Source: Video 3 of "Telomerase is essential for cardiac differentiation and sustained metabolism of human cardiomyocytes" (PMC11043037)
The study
The authors use human induced pluripotent stem cells (hiPSCs) carrying a doxycycline-inducible CRISPRi system (dCas9-KRAB plus a guide RNA against the TERT promoter) to silence telomerase over successive passages. They then differentiate the cells towards cardiomyocytes by timed Wnt activation (CHIR99021) and inhibition (IWP2), and ask what telomerase and telomere length do in this process.

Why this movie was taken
It shows the "reversal" group, in which doxycycline was given and then withdrawn at the stem cell stage before differentiation. Companion movies show never-treated and doxycycline-treated cells. The culture is filmed live at day 12, before cardiomyocyte purification. Brightfield microscopy, greyscale, no fluorescent marker shown; single panel. Frame interval, scale and number of passages on and off doxycycline are not given for this movie. The first and last frames look different, so more than one field may be joined; this is not stated. The movie was identified by file order, as the frames carry no labels.

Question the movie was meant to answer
What does the culture look like at day 12 in this group, and is there any movement, and where?

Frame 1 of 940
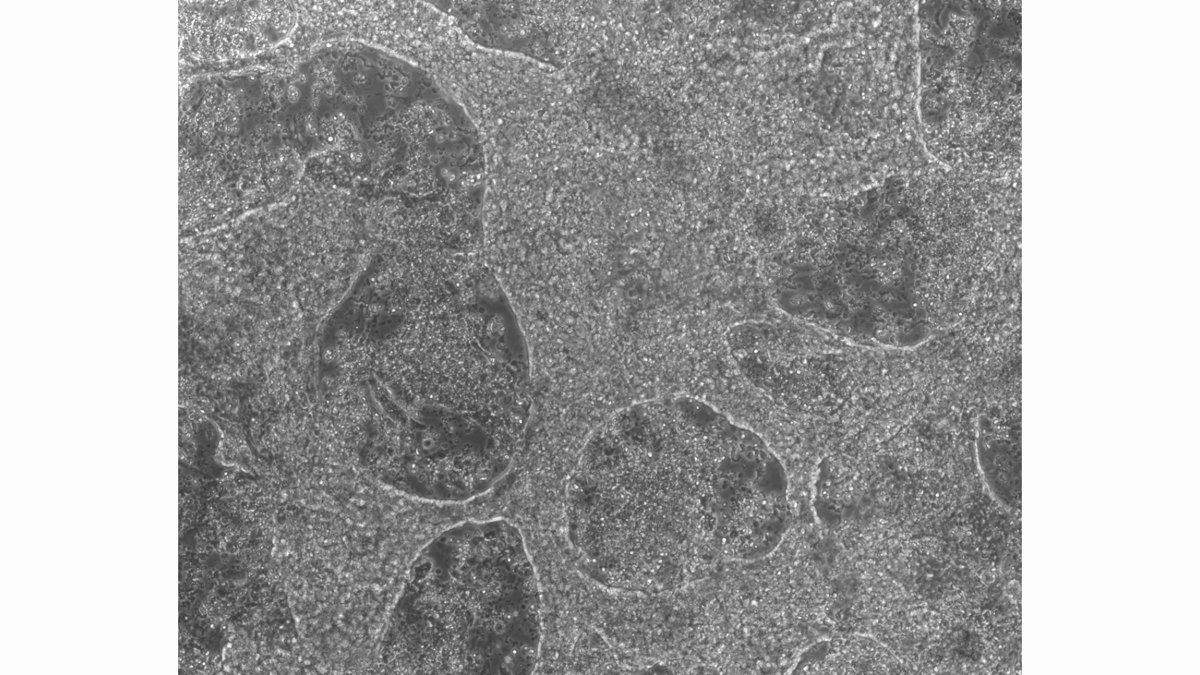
This culture is a day-12 cardiac differentiation that began as hiPSCs. CHIR99021 blocks GSK3, so β-catenin drives the cells into mesoderm; IWP2 then stops Wnt secretion and favours cardiac fate. In similar protocols, beating starts around days 7 to 10: each action potential releases calcium, sarcomeres shorten, and gap junctions pass excitation on, so connected sheets contract together. In this group, dCas9-KRAB had silenced TERT in the stem cells, and doxycycline was then withdrawn so that telomerase could return. The movie asks whether cells with that history build a tissue that moves.

The cells have formed a thick, crowded, probably multilayered sheet, so dense that individual outlines are lost in its granular texture. It runs as broad, connected bands around rounded, thinner areas, where flat cells or matrix lie under scattered granules, probably dead cells and debris. The sheet ends at these areas in smooth, curved, bright rims, as expected if the tissue pulls on its own edges, though local detachment or uneven cell loss could also have opened them. Without a marker, cardiomyocytes cannot be told from stromal or other cells, since purification has not yet been done. One frame cannot show beating; the rims and bands are where rhythmic shortening would be easiest to see.

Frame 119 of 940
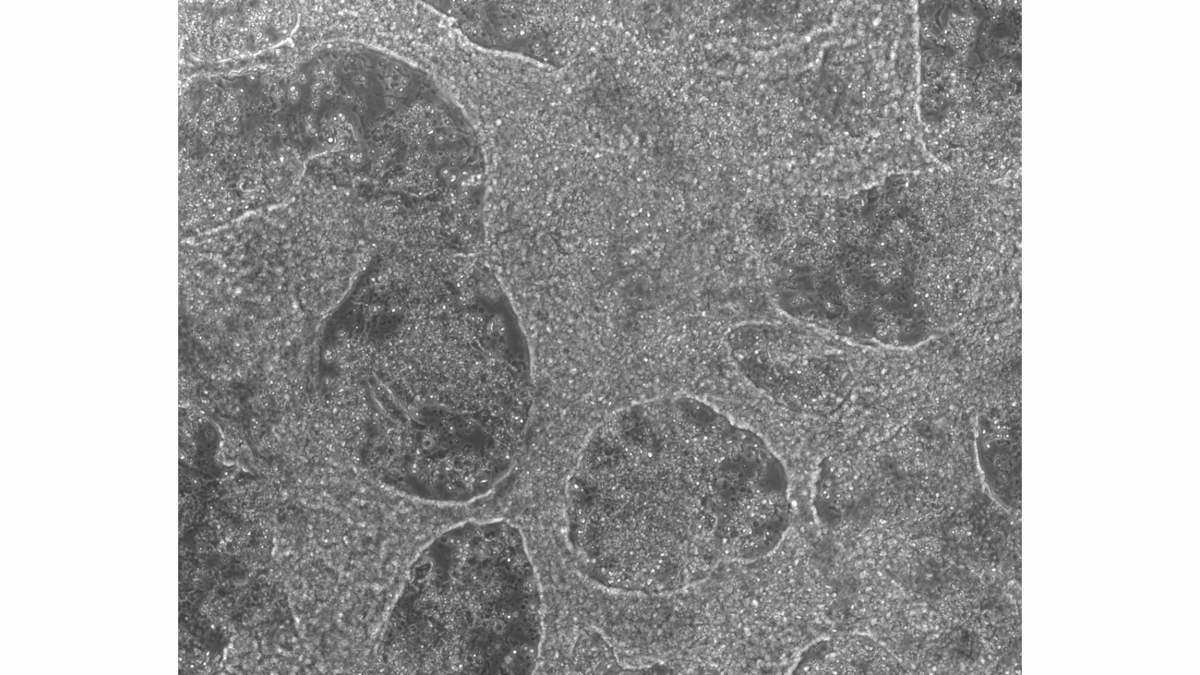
The tissue is beating. Five times in this interval, at about frames 9, 33, 61, 85 and 109, parts of the sheet shift together, hold for roughly ten frames and swing back. The steady spacing of about 25 frames and the repeat of the same directions at each place fit spontaneous excitation of coupled cardiomyocytes, in which calcium release shortens the sarcomeres. Which half of the swing is shortening cannot be certain, though the faster first half is the better candidate.

The stroke is small, about 0.3–0.4% of the field width at most. It is strongest in the thick bridge along the upper rim of the largest thin area. The bridge between the two lower thin areas and the band beyond the round one move too, in other directions, while the middle of the large thin area stays almost still. A shaken dish would move everything alike, so the pull arises within the sheet.

The rims return to their places after every beat, so the openings neither widen nor close and the tissue keeps its attachments. Moving tissue need not itself contract: in other hiPSC-cardiomyocyte sheets, some regions are probably stretched passively by neighbours (PMC7511828). Cardiac cells therefore work somewhere in this field, but their exact borders are not shown.

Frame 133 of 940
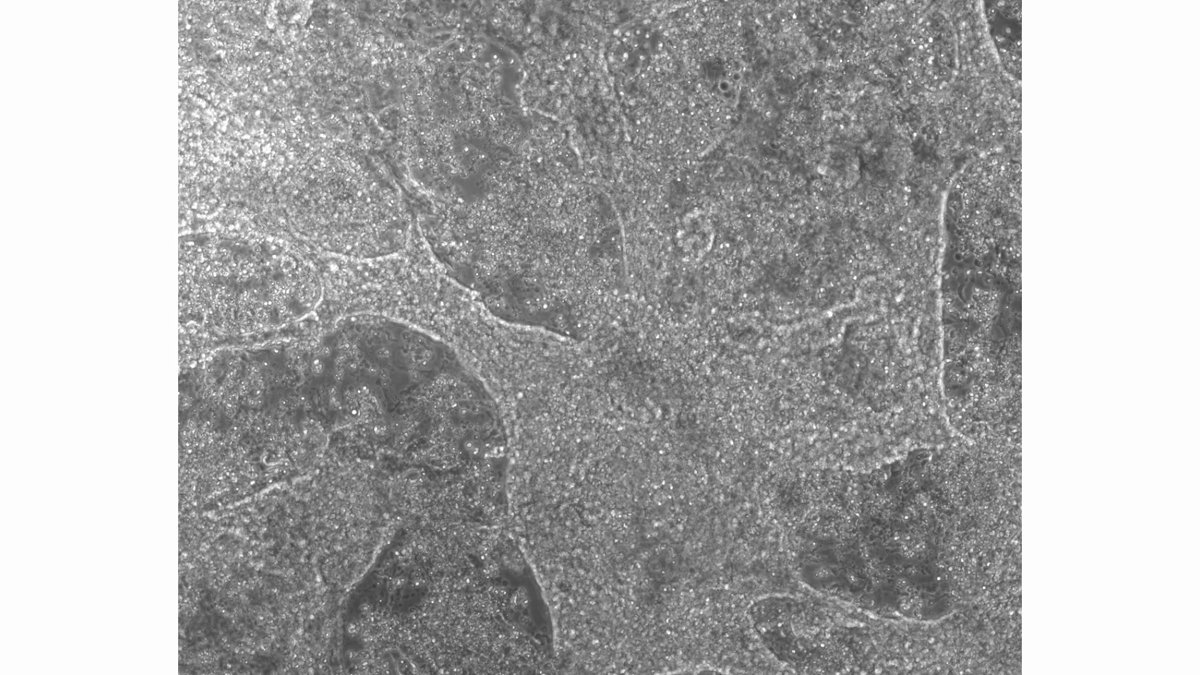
The operator moved the dish, carrying rims, bridges and granules the same way, but the sheet also beats as the move ends. In the last few frames, the bridge above the large thin area shifts relative to its surroundings, about 25 frames after the previous beat began and in the tissue that pulled most strongly before. The rhythm therefore continues unbroken while the dish moves. A local stroke during the fast part of the move would be harder to see.

The shift reveals neighbouring tissue, where thick bands again alternate with thinner patches, although many borders are fainter here. Bands between several openings meet at a narrow node, and fine folds or strands run out from it. Since tissue next to the node moves with each beat, cells or matrix there are probably bunched along a line that is pulled repeatedly, although uneven cell growth could look similar. A small rounded cluster also lies in the sheet, perhaps an aggregate or dying cells. The patchiness therefore extends beyond the first area, and which of these cells contract remains unknown.

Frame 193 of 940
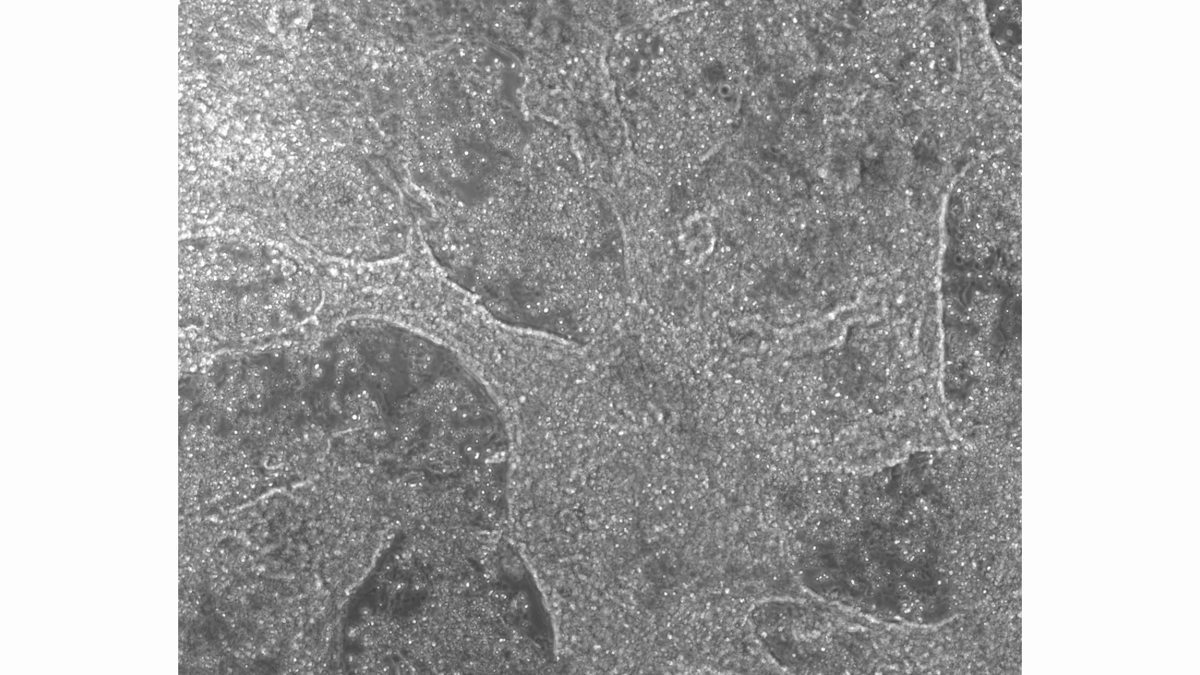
The sheet goes on beating while the dish rests. Local swings rise and fall again every 25 frames or so, and two complete out-and-back cycles are visible. The bridge between the node and the large thin area is again a main moving site, with a stroke of nearly 0.3% of the field width, so this activity belongs to that piece of tissue and not to a place in the image. Tissue on the other side of the node moves in a different direction, toward the bridge as the bridge moves toward it, which fits shortening between them. The far thin area's border moves less. All these structures return, so the openings keep their outlines and nothing tears.

Late in the interval, granules over the thin areas and part of the sheet sharpen together, while the folds at the node soften. This lasting change is probably a shift of focal plane and is separate from the beats, which reverse. It suggests that the culture has depth, with rounded bodies, perhaps dead cells or debris, at a different height from the folds.

Thick bands and thin patches alternate beside the long far border too, perhaps because cells condensed or were lost unevenly. The beating bridge probably contains cardiomyocytes, but tissue pulled by a neighbour would also move.

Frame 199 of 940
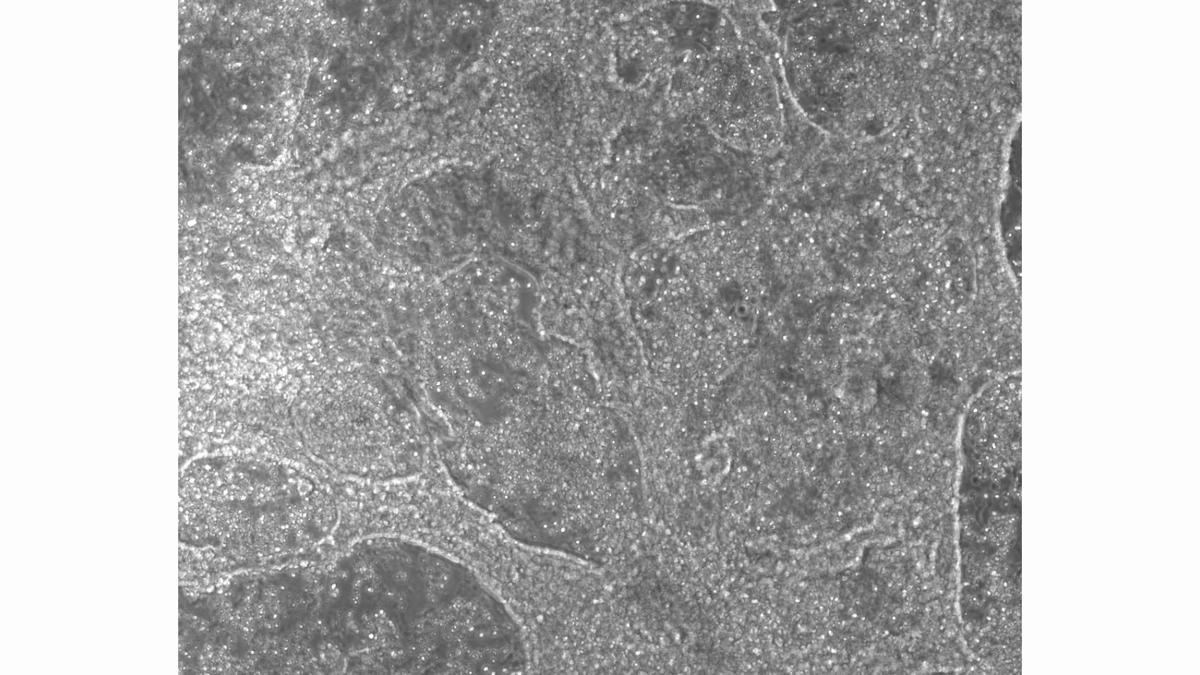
The dish was moved again, and this carries the bridges, the node, the small ring-shaped cluster and the long far rim nearly the same distance. Beneath that shared shift, the tissue is probably in the return half of a beat: the bridge and the tissue beside the far rim lag by small amounts, well under 0.3% of the field width. Only about a quarter of a beat fits in this interval, so no full cycle can be seen here.

The move brings in more of the same patchy sheet: thin areas with curved rims, some of them small and rounded, between granular bands. Uneven condensation, growth or detachment therefore seems to affect the culture widely rather than one damaged spot. Next to the node, a brighter, coarser patch travels with the tissue, so it is unlikely to be just uneven lighting. Cells there are probably piled higher or more rounded. Tissue at this side of the node moved in the earlier beats. In similar differentiations, beating cells often lie in dense regions, but density alone does not identify cardiomyocytes.

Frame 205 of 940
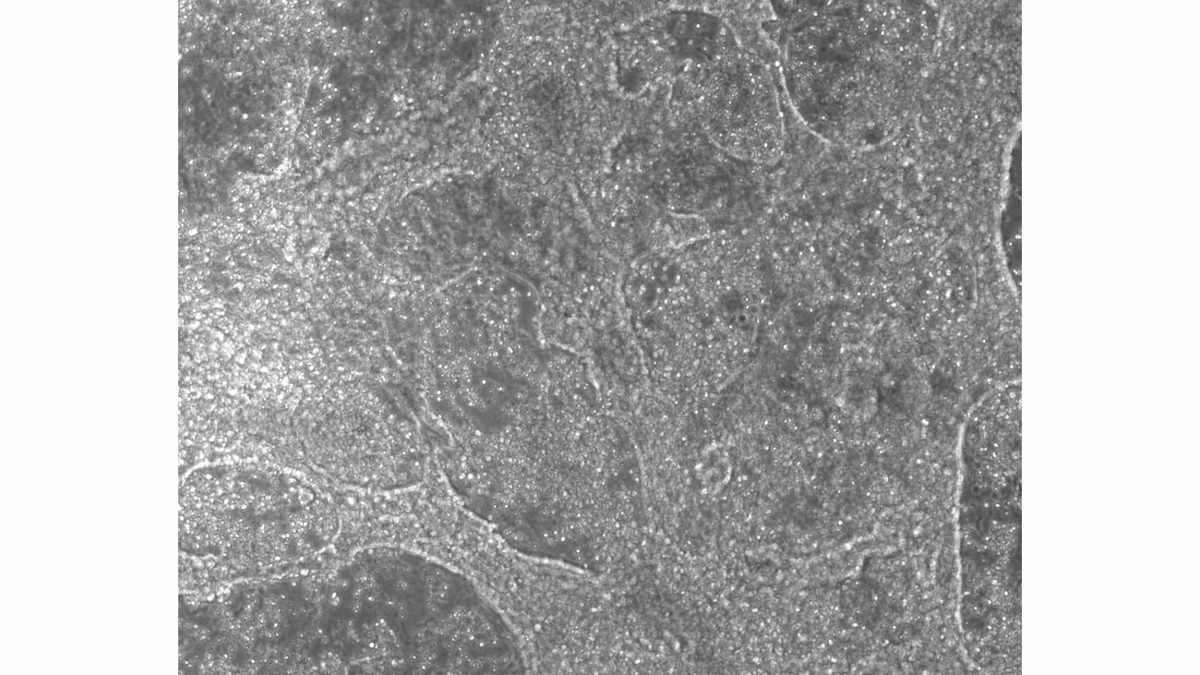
As the dish slows to rest, most of the remaining displacement is shared: the long rim beside the far thin area, the ring-shaped cluster and the bridge below the node shift the same way. The bridge and the edge of the large thin area next to it also move on their own, by about 0.2–0.3% of the field width relative to their surroundings. This is the site that swung in the earlier beats, so the next beat is probably starting here, although the return falls outside so short a stretch.

The folds at the node look slightly altered in sharpness and spacing. A pull from the neighbouring bridge could shift them, but the grain softens at the same time, so focus or motion blur could also explain it. The openings keep their outlines. The sheet is therefore still intact and attached while part of it pulls, and which side of the node holds the contracting cells remains open.

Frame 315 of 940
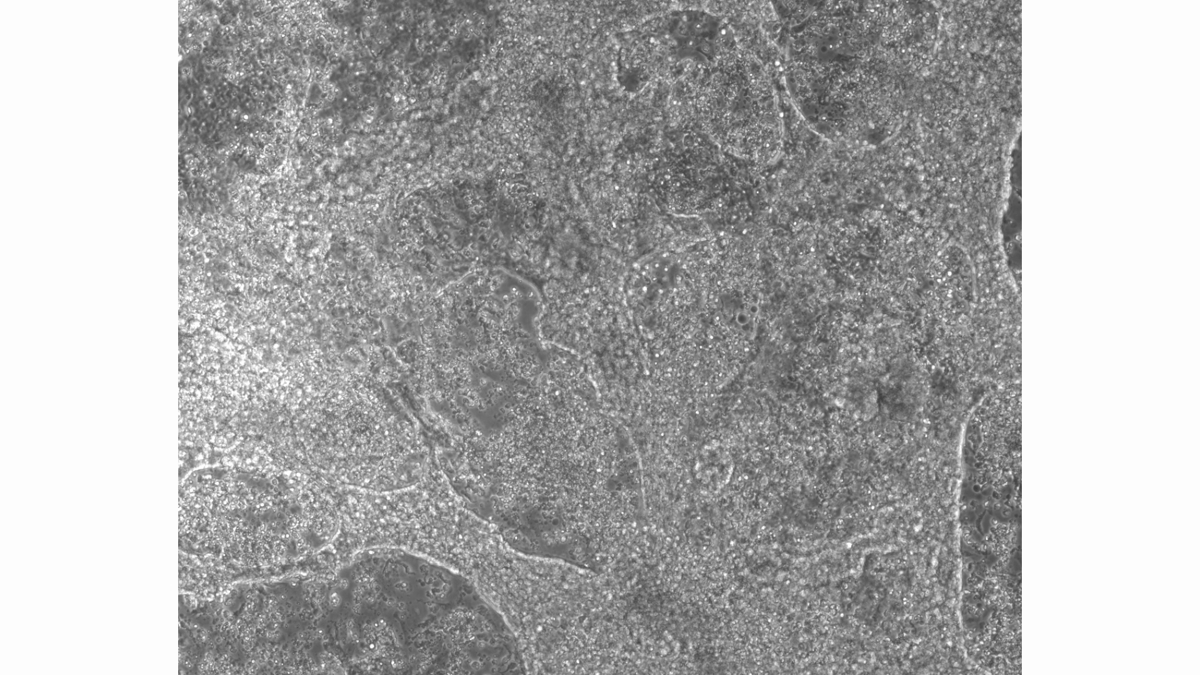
The sheet beats four times while the dish rests, with swings centred near frames 230, 257, 280 and 304. The dense, coarse patch beside the node, the tissue next to the long far rim and the bands around the thin areas at the edge of the field all move and return, by roughly 0.2–0.3% of the field width. They do not move alike: the far-rim tissue runs in one direction while the dense patch runs in another. Several separate stretches of the sheet therefore pull in time with one another, as expected if gap junctions carry one rhythm across them. The dense patch thus takes part in the beating, though it may be pulled by its neighbours.

The depth being viewed also changes. The focus first softens the folds and enlarges the bright granules, then passes to a plane where the granules fade and the folds sharpen. The granules therefore probably lie above the folds, as expected of dead or rounded cells resting on living tissue.

This plane refines my first description of the thin areas. Much of their floor carries a fine, mesh-like texture, probably flat cells still attached, while only small smooth patches near the node look bare. In similar differentiations, flat cells are often non-cardiac, but their identity is untested here.

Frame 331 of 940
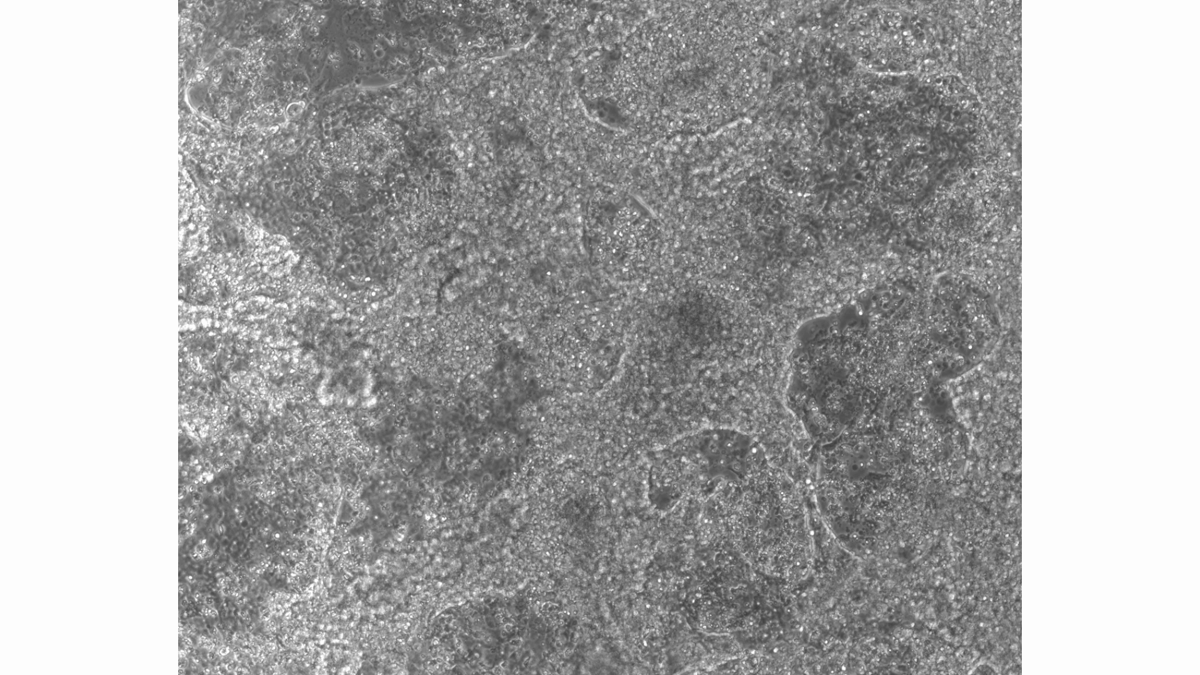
The dish moved again, carrying the small rounded thin area and the paired strands beside it to a new place, and a beat is visible within the end of the move. Dense tissue between the bright-edged cluster and the lobed thin area slides relative to the strands and thin patches by a few thousandths of the field width. A shared shift cannot produce that difference, so the newly seen tissue also pulls. The node has left view, so its region can no longer be followed.

The newly seen tissue is again thick and granular, with thinner areas set into it. In one of these, separate spread cells can be made out on a smooth floor, which supports the earlier reading that a flat, attached layer remains there. A lobed area beside the strands has small bare-looking pockets against its rim, where cells probably pulled back or detached. A coarse, bright-edged cluster in the dense tissue is probably a raised aggregate. It lies within or beside the moving region, so it may beat or be carried; its cell type is unknown.

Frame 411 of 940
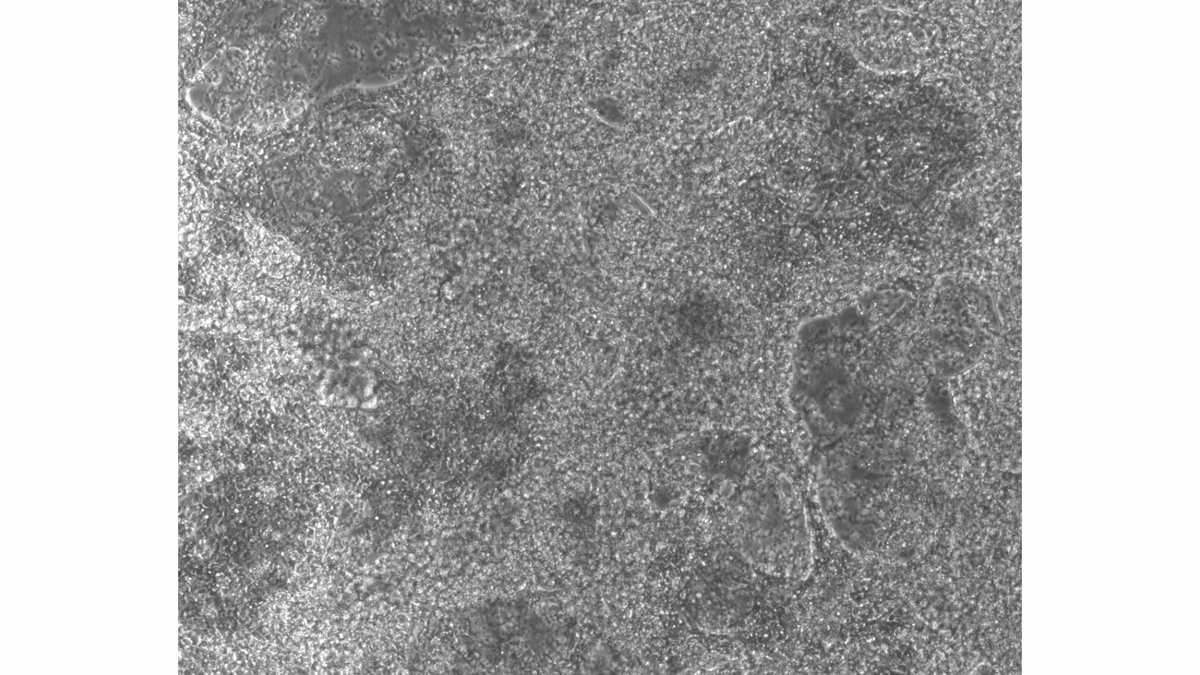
The dense tissue beats strongly here. Its swings repeat about every 25 frames, with quick phases near frames 355, 381 and 405. The tissue between the raised cluster and the lobed thin area moves toward the lobed side and back each time, by up to 0.4% of the field width. The raised cluster travels with it by a smaller amount, while the lobed area's floor and the paired strands hardly move. Stroke size therefore falls off within a short distance. The pull probably comes from cardiomyocytes in the dense tissue, and the lobed area and strands may be less contractile or better anchored.

The plane of view also drifts to another depth, mostly in the first half. The pebbly relief of the dense tissue dissolves into fine grain and the arched rim beside the strands fades, while the cluster's edges and several rounded outlines sharpen, including one inside the lobed area. The beats go on after focus has steadied, so focus does not cause them. Structures lie at different heights, supporting a multilayered culture. The rounded outlines may be edges of lifted or overlapping cell layers, though this is a guess.

The smooth patch in the lobed area also looks larger as its granules fade, so I was too quick to suggest cell retraction there: part of that bareness depends on focus.

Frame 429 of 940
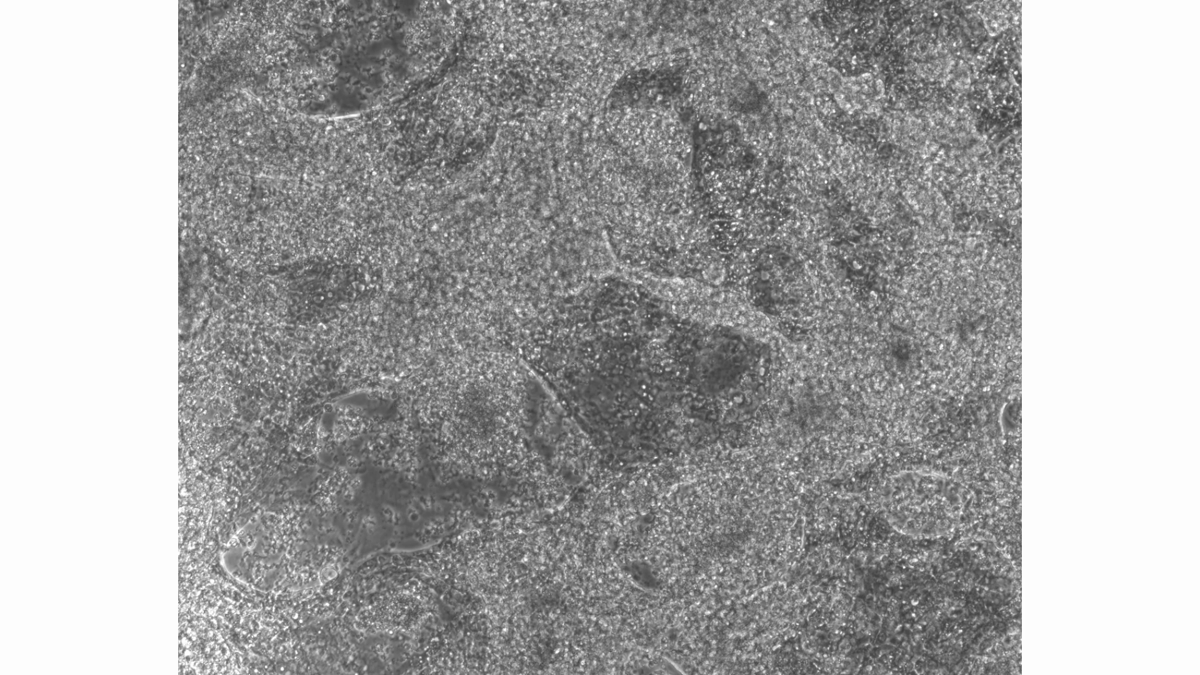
The dish moved again and dominates this interval. The smooth-floored thin area, the small dark pocket and the rounded rim beyond it all travel the same way by nearly the same distance, quickly at first and then more slowly. I cannot separate a clear beat from the fast part of the move, but the stretch is shorter than one beat period, so this is no evidence that beating stopped. The raised cluster and lobed area have left view, so their motion can no longer be followed.

The smooth-floored area is now seen whole. Separate cells lie spread on its floor, some with radiating extensions, and the thick sheet ends around it in a curved rim. This strengthens the reading that flat, attached cells persist there; they may be stromal, but their identity is untested.

Beside it lies an angular thin patch, flanked by a straight edge and a thick, ridge-like band. Straight borders suggest cells pulled taut between anchor points, although a folded or lifted sheet margin could look the same.

